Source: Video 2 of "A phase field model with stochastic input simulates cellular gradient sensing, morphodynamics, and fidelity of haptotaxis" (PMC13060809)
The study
The authors build a computer model of a mesenchymal cell migrating on extracellular matrix. Adhesion sites switch on and off at random and feed a phase field model of signaling, protrusion and cell shape.

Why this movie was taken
It sets a simulation beside a live cell over the same time span. Left: simulated cell, axes in µm (160 µm box); black dots are occupied adhesion sites, and colour inside the cell is the level of the model's activator, a proxy for adhesion-based signaling (scale to 3.0). The gradient condition is not stated. Middle and right: one IA32 fibroblast on fibronectin, imaged by TIRF; EGFP-Paxillin (cyan) marks adhesion structures, and mScarlet-AktPH (magenta) is a biosensor recruited to the plasma membrane by PI3K signaling (3' phosphoinositides). Scale bar 20 µm. The clock runs 0.00 to 3.95 min over 80 frames, about 3 s per frame; the methods state an image every 10 s, so experimental images may repeat.

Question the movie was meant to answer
How do adhesions, signaling and cell shape change over minutes in the real cell and in the simulated one?

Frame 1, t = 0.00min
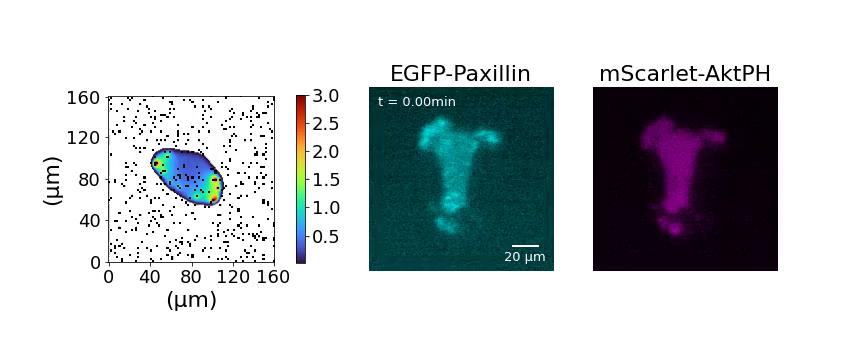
A mesenchymal fibroblast crawls by gripping fibronectin through integrins, which gather paxillin and other proteins into adhesions. In other work, these adhesions anchor actin and promote Rac and PI3K signaling, which drives protrusion; protrusion then lays down new adhesions, closing a positive loop, while contractility pulls in weakly held regions. The model condenses this into randomly switching adhesion sites that feed an activator, which pushes the cell edge outward. The comparison asks whether such noisy local feedback can produce the shape changes of a real cell over about four minutes.

The real cell starts with several competing ends: two lobes splay from its broad end, and a narrow trunk leads to a separate patch of contact at the other. That patch probably belongs to the same cell, joined by membrane too far from the glass for TIRF to detect. Paxillin is enriched in the lobes and near the trunk's far end, suggesting adhesion at both extremes. AktPH is comparatively even, so PI3K signaling shows no clear dominant front, although cytosolic probe and closeness to the glass also contribute to its signal. The simulated cell is likewise undecided: activator peaks at two opposite poles around occupied sites, with a quiet middle, stretching it into an oval.

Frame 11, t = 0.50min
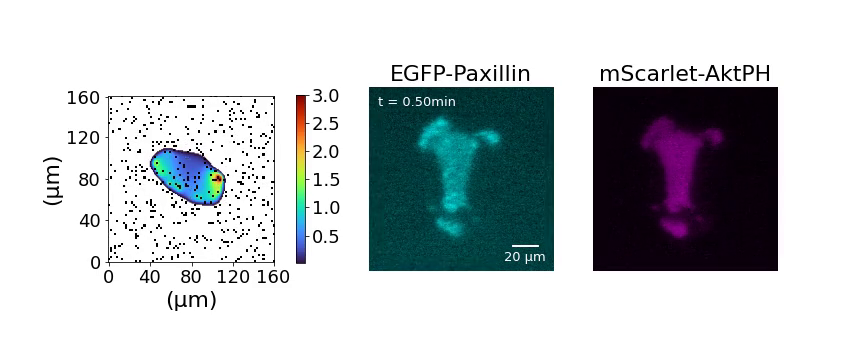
The simulated cell is starting to break its tie between poles. Activator fades at one end and at one of the two hot spots on the opposite end. It builds at the other hot spot, where several occupied sites now cluster, and the edge bulges slightly just outside it. Closely spaced adhesions probably sum their inputs and keep local signaling high, while isolated sites cannot sustain it as they switch off; a limited shared activator could also make the poles compete. The outline otherwise barely moves, so signaling reorganizes within half a minute, ahead of shape.

The fibroblast shows its clearest change at the separate patch beyond the trunk, which enlarges and brightens in both paxillin and AktPH, while the two lobes largely hold their shape. This end is therefore gaining contact with the fibronectin, perhaps through local protrusion. Because both probes rise together, membrane settling closer to the glass could explain it without new PI3K activity.

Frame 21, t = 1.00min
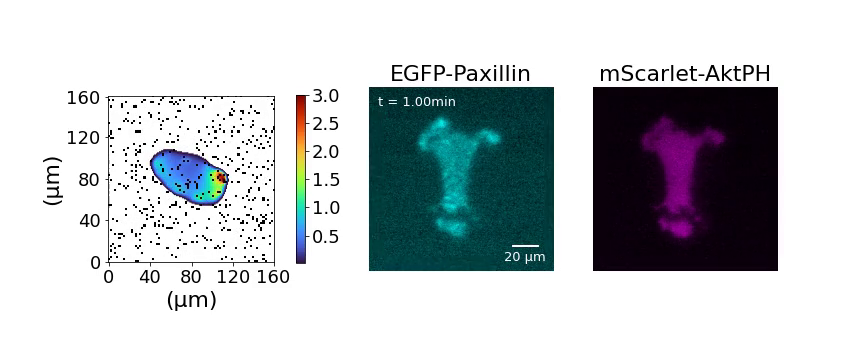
The simulated cell has now nearly settled on one front. Activator keeps fading at the losing pole as its adhesion input thins out, while the winning hot spot intensifies, shifts outward with its cluster of occupied sites, and is flanked by a band of moderate activity along that end. The edge there advances by only a micrometre or two. The opposite end has not retracted, so polarity is being set in signaling first, and the cell is lengthening slightly rather than translocating.

The fibroblast remodels at both ends. The separate patch broadens and resolves into a smaller and a larger part, and small contacts appear in the gap to the trunk in both probes, supporting the idea that it is one cell with membrane touching down intermittently. AktPH is concentrated in the larger part, perhaps local PI3K activity, though closer contact would look similar. At the splayed end, one lobe starts to weaken: its paxillin and AktPH both drop by roughly a fifth, and the band of paxillin along its edge thins in the middle. Adhesions there are probably beginning to disassemble, or the membrane to lift. The other lobe holds its paxillin-rich tip, so the real cell has not yet chosen a single front.

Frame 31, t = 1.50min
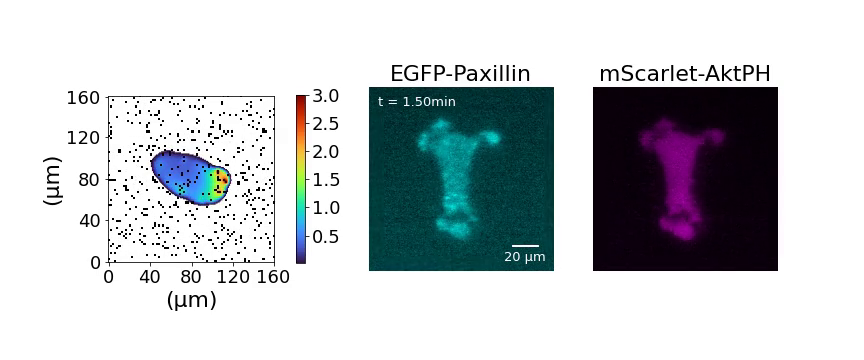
The simulated cell is turning a single hot spot into a broader front. The activator peak stays intense for about 18 seconds, then weakens as the tight cluster of occupied sites thins. Moderate-to-high activity meanwhile spreads sideways through the sites scattered along that end. Random switching therefore redistributes the signal within the front without erasing polarity, probably because neighbouring sites and activator spread cover for those that switch off. That end bulges forward by about 2 µm and rounds out, while the opposite pole dims further and barely retracts, so the cell is only just still elongating.

In the fibroblast, the narrow end consolidates: the scattered contacts merge with the patch, and bridges in both probes now nearly join it to the trunk around a remaining dark gap. This strengthens the one-cell reading and suggests membrane settling or spreading onto fibronectin there. At the splayed end, the weakening lobe breaks into two separate paxillin-rich remnants as the contact between them fades. It loses paxillin at least as much as AktPH, which points to adhesions coming apart or membrane lifting rather than to a drop in PI3K signaling alone. The other lobe keeps its paxillin.

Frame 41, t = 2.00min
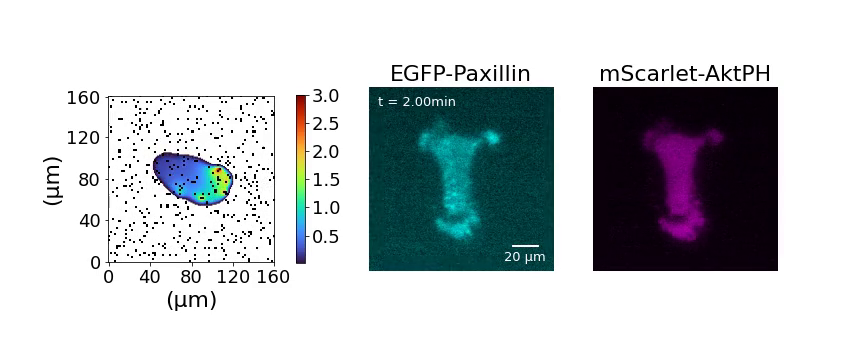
The simulated cell keeps its polarity, but its internal peak of signaling moves within the front. As sites turn over, activator fades near the outermost edge and stays highest around a few sites on one flank. Late in the interval a weaker focus appears on the opposite flank, where new occupied sites have clustered. The rear dims further, and both ends shift forward by only a micrometre or two, a first hint of translocation. Shape probably averages over these fluctuations because the edge responds more slowly than the activator.

In the fibroblast, one splayed lobe loses paxillin and AktPH signal gradually, most clearly at its outer tip, while the other keeps a compact paxillin-rich end. Joint loss suggests adhesion disassembly with membrane lifting or retracting, rather than a drop in PI3K signaling alone. The narrow end instead widens into a crescent, probably by spreading. Its connection to the trunk is now mainly along one side, so the bridging seen earlier is not steadily closing the gap.

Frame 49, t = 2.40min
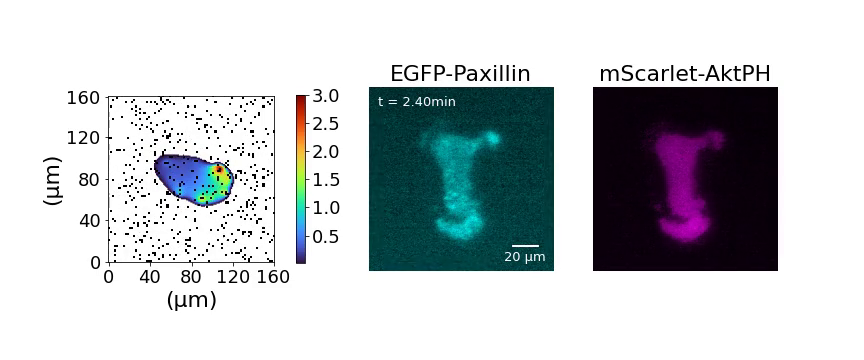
The fibroblast is shifting its balance toward the narrow end, which now looks increasingly like a single front. The ragged crescent fills into a smooth-edged, continuous sheet, and the gap to the trunk shrinks to a notch on one side as contact spreads along the other. AktPH rises there well above its trunk level, with paxillin rising in nearly the same proportion. Because the trunk does not brighten alongside them, local PI3K signaling coupled to spreading is plausible, though a flatter, closer membrane would also raise both probes together. At the splayed end, the weakening lobe fades to scattered specks, probably as membrane lifts or retracts, while the other lobe keeps its paxillin-rich tip and remains anchored.

The simulated cell refocuses its signaling on one flank of its front. Activator climbs toward the top of the scale around a small cluster of sites within about ten seconds and stays high. The focus on the opposite flank persists at a lower level, and it is the stretch of front between the two that loses activator. The edge beside the hot spot bulges slightly, and the dim rear creeps inward by 2 to 3 µm.

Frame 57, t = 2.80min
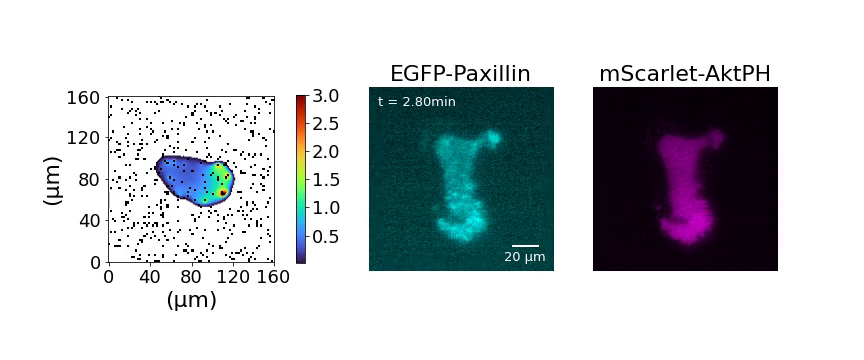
The simulated cell hands its peak signaling from one flank of the front to the other without losing polarity. The strong hot spot decays over roughly 15 seconds as its tight cluster of sites thins. Activator then climbs steeply around a new cluster on the opposite flank, reaching the top of the scale in the last few seconds. The flank focus noted earlier fades; this one forms nearer the leading edge. The outline changes by only a micrometre or two, mostly at the creeping rear, again suggesting that shape averages over fast adhesion noise.

The fibroblast strengthens the narrow end's connection to the trunk: the two fuse broadly along one side, leaving a notch on the other. Contact keeps extending toward that fused side and slightly outward, with a more irregular margin, so the smooth sheet was short-lived. Paxillin and AktPH both stay highest at this end and climb together, and AktPH dims by only a few per cent over the trunk. PI3K signaling could be polarizing, but the matched rise in paxillin means that added membrane contact and adhesion could account for much of it. The weaker lobe is nearly gone; the other keeps its paxillin-rich tip.

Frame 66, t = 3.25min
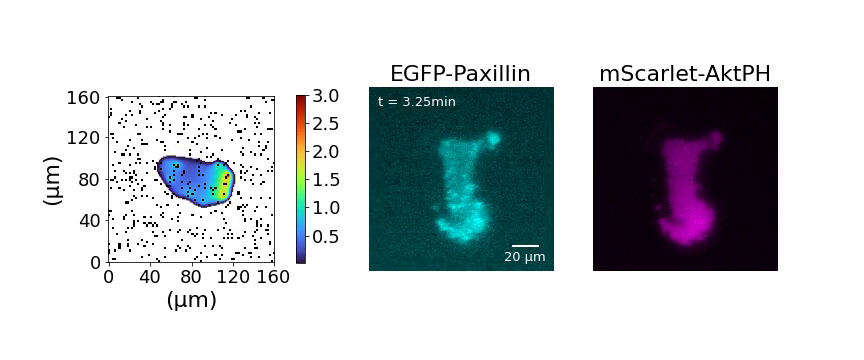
The simulated cell spreads its signaling from one dominant hot spot into a band along the leading edge. The hot spot stays near the top of the scale for about 12 seconds, then collapses over the next 10 to 12 as its cluster of sites thins. Meanwhile, a focus on the opposite flank and the sites between them sustain moderate-to-high activator. The front therefore outlasts the cluster that dominated it. New sites near the rear raise activator only faintly there, so they do not yet amount to a rival front. The outline hardly changes.

The fibroblast keeps its polarity toward the narrow end, where AktPH rises further and fills more evenly, while paxillin remains patchy. This fits PI3K signaling spread across a region rather than confined to individual adhesions, although paxillin rises by a similar proportion and part of the gain may be membrane contact. The trunk holds steady in both probes, so the brightening is local to this end. At the opposite end, the margin where the lobe disappeared draws in by about 2 µm, so the cell is now withdrawing there as well as losing adhesion, probably by contraction. The notch persists, and the remaining splayed lobe keeps its paxillin-rich tip as an anchor.

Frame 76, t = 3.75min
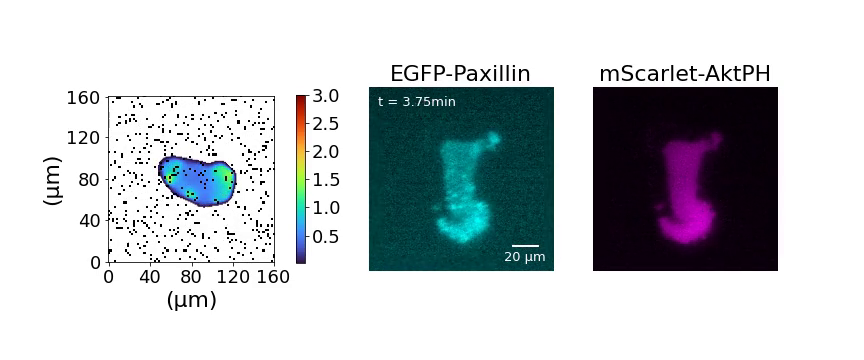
The simulated cell's polarity is weakening, and the two-pole competition is returning. Its front loses activator first on one flank, then at the remaining focus, which fades from about 3.6 min as nearby occupied sites thin out. At the rear, sites gather into a cluster and activator climbs steadily, ending with a small spot at least as high as the front; a weaker focus also forms on the side edge between them. Rear adhesions can therefore seed a rival once enough of them cluster. The rear edge still creeps inward by a micrometre or two and does not bulge, so the rival signal has not become protrusion, consistent with shape lagging signaling.

The fibroblast holds its bias toward the narrow end, but growth there has stalled. The crescent's ragged margin evens out into a smoother arc while its contact area and both probes stay level, so the front is remodeling rather than spreading. The trunk also stays steady. Change continues at the opposite end: the margin beside the lost lobe draws in by roughly another 2 µm, and from about 3.6 min the surviving lobe's tip starts to lose paxillin and AktPH together. Its hold is probably loosening, either because adhesions disassemble under tension or because the membrane is lifting. The notch persists.

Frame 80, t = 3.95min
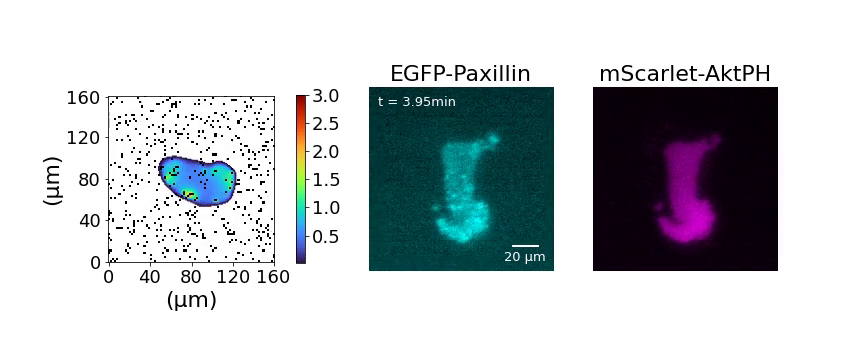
The simulated cell loses its single dominant front and ends with three competing foci. Over about 12 seconds, activator fades along the old front and the rear spot also weakens. Meanwhile, a focus on the side edge between them climbs steadily as occupied sites gather there, becoming the strongest in the cell. The rear rival was therefore short-lived, and it is the side that gains. The outline barely moves, so this signal has not yet driven protrusion. With the old front weak, chance clustering can probably shift the balance, though whether it would reorient the cell is unknown.

The fibroblast is losing its last strong anchor at the splayed end. The surviving lobe's tip shrinks and drops by about a quarter in both paxillin and AktPH within 12 seconds, while the stalk joining it to the trunk stays bright. Joint loss from the tip inward suggests adhesions letting go and membrane lifting or being pulled in, the usual prelude to rear retraction in other mesenchymal cells, though detachment itself is not seen. The narrow end is unchanged, with paxillin and AktPH still highest there and the notch still open. The real cell thus ends with a clear front and a weakening rear, while the simulated one ends undecided.

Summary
A mesenchymal cell grips fibronectin through integrin adhesions. In other work, paxillin-containing adhesions promote Rac activity at the leading edge [PMC6930425], which drives protrusion, and protrusion makes new adhesions. In the fibroblast, two splayed lobes and a separate patch beyond a narrow trunk compete at 0.00 min. The patch broadens by 1.00 min, becomes a crescent by 2.40 min, fuses with the trunk on one side by about 2.80 min and stops growing at about 3.25 min, its outer edge some 10 µm further out. One lobe starts losing paxillin and AktPH between 0.50 and 1.00 min, splits by 1.50 min and is nearly gone by 2.80 min. The broad end's margin then keeps drawing in, about 9 µm overall, and the surviving lobe's tip fades from about 3.6 min. The cell has polarized and begun to shift toward the crescent.

The simulated cell breaks its two-pole tie by 1.00 min and keeps one shifting front until about 3.25 min. Its front advances and its rear retracts by roughly 10 µm. Activator then weakens at the front, and foci at the rear and side compete at 3.95 min. Random adhesion switching can therefore both establish and erode polarity.

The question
Partly answered. In the simulated cell, activator follows clusters of occupied sites within tens of seconds, while shape changes slowly (0.00, 1.00, 2.40 and 3.95 min). In the fibroblast, paxillin and AktPH rise in nearly the same proportion where contact expands and fall together where lobes fade (0.00, 2.40, 3.25 and 3.95 min), so adhesion, signaling and shape change in concert. AktPH gains little relative to paxillin at the front, so a specific PI3K increase is not shown; TIRF brightness also depends on membrane height and probe amount. Which comes first is unresolved: paxillin leaves the first lobe slightly ahead of AktPH, but only by seconds. The experimental images do not repeat, so with a stated interval of 10 s, the clock may not give the fibroblast's true times. The simulated activator hops between foci more than AktPH does, and only the fibroblast keeps its bias to the end. One cell and one run cannot test the model quantitatively.

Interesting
1. The first lobe fades while the opposite patch grows, in parallel from about 0.6 to 2.8 min, each about half complete near 2.0 min. The ends may compete through tension or shared signaling components; a model of melanoma cells on fibronectin needed competition for shared Rac and Rho pools [PMC5436877]. The timing is clear, the link uncertain. Test: locally activate Rac at one end with light and measure adhesion loss at the other, with and without myosin inhibition.

2. The front grows from a patch separated from the trunk by a dark gap that later partly closes. Membrane probably arches over the gap and then settles. I am fairly confident it is one cell, less so that it arches. Test: combine TIRF with confocal imaging of a membrane dye, or interference reflection microscopy.

3. AktPH fills the crescent more evenly than paxillin, which stays patchy (3.25 min). PI3K lipids may spread beyond individual adhesions, or the probe's cytosolic pool may smooth the signal; the paxillin images are also noisier. Confidence is low. Test: image a lipid-binding-dead AktPH alongside a membrane marker, then inhibit PI3K acutely.

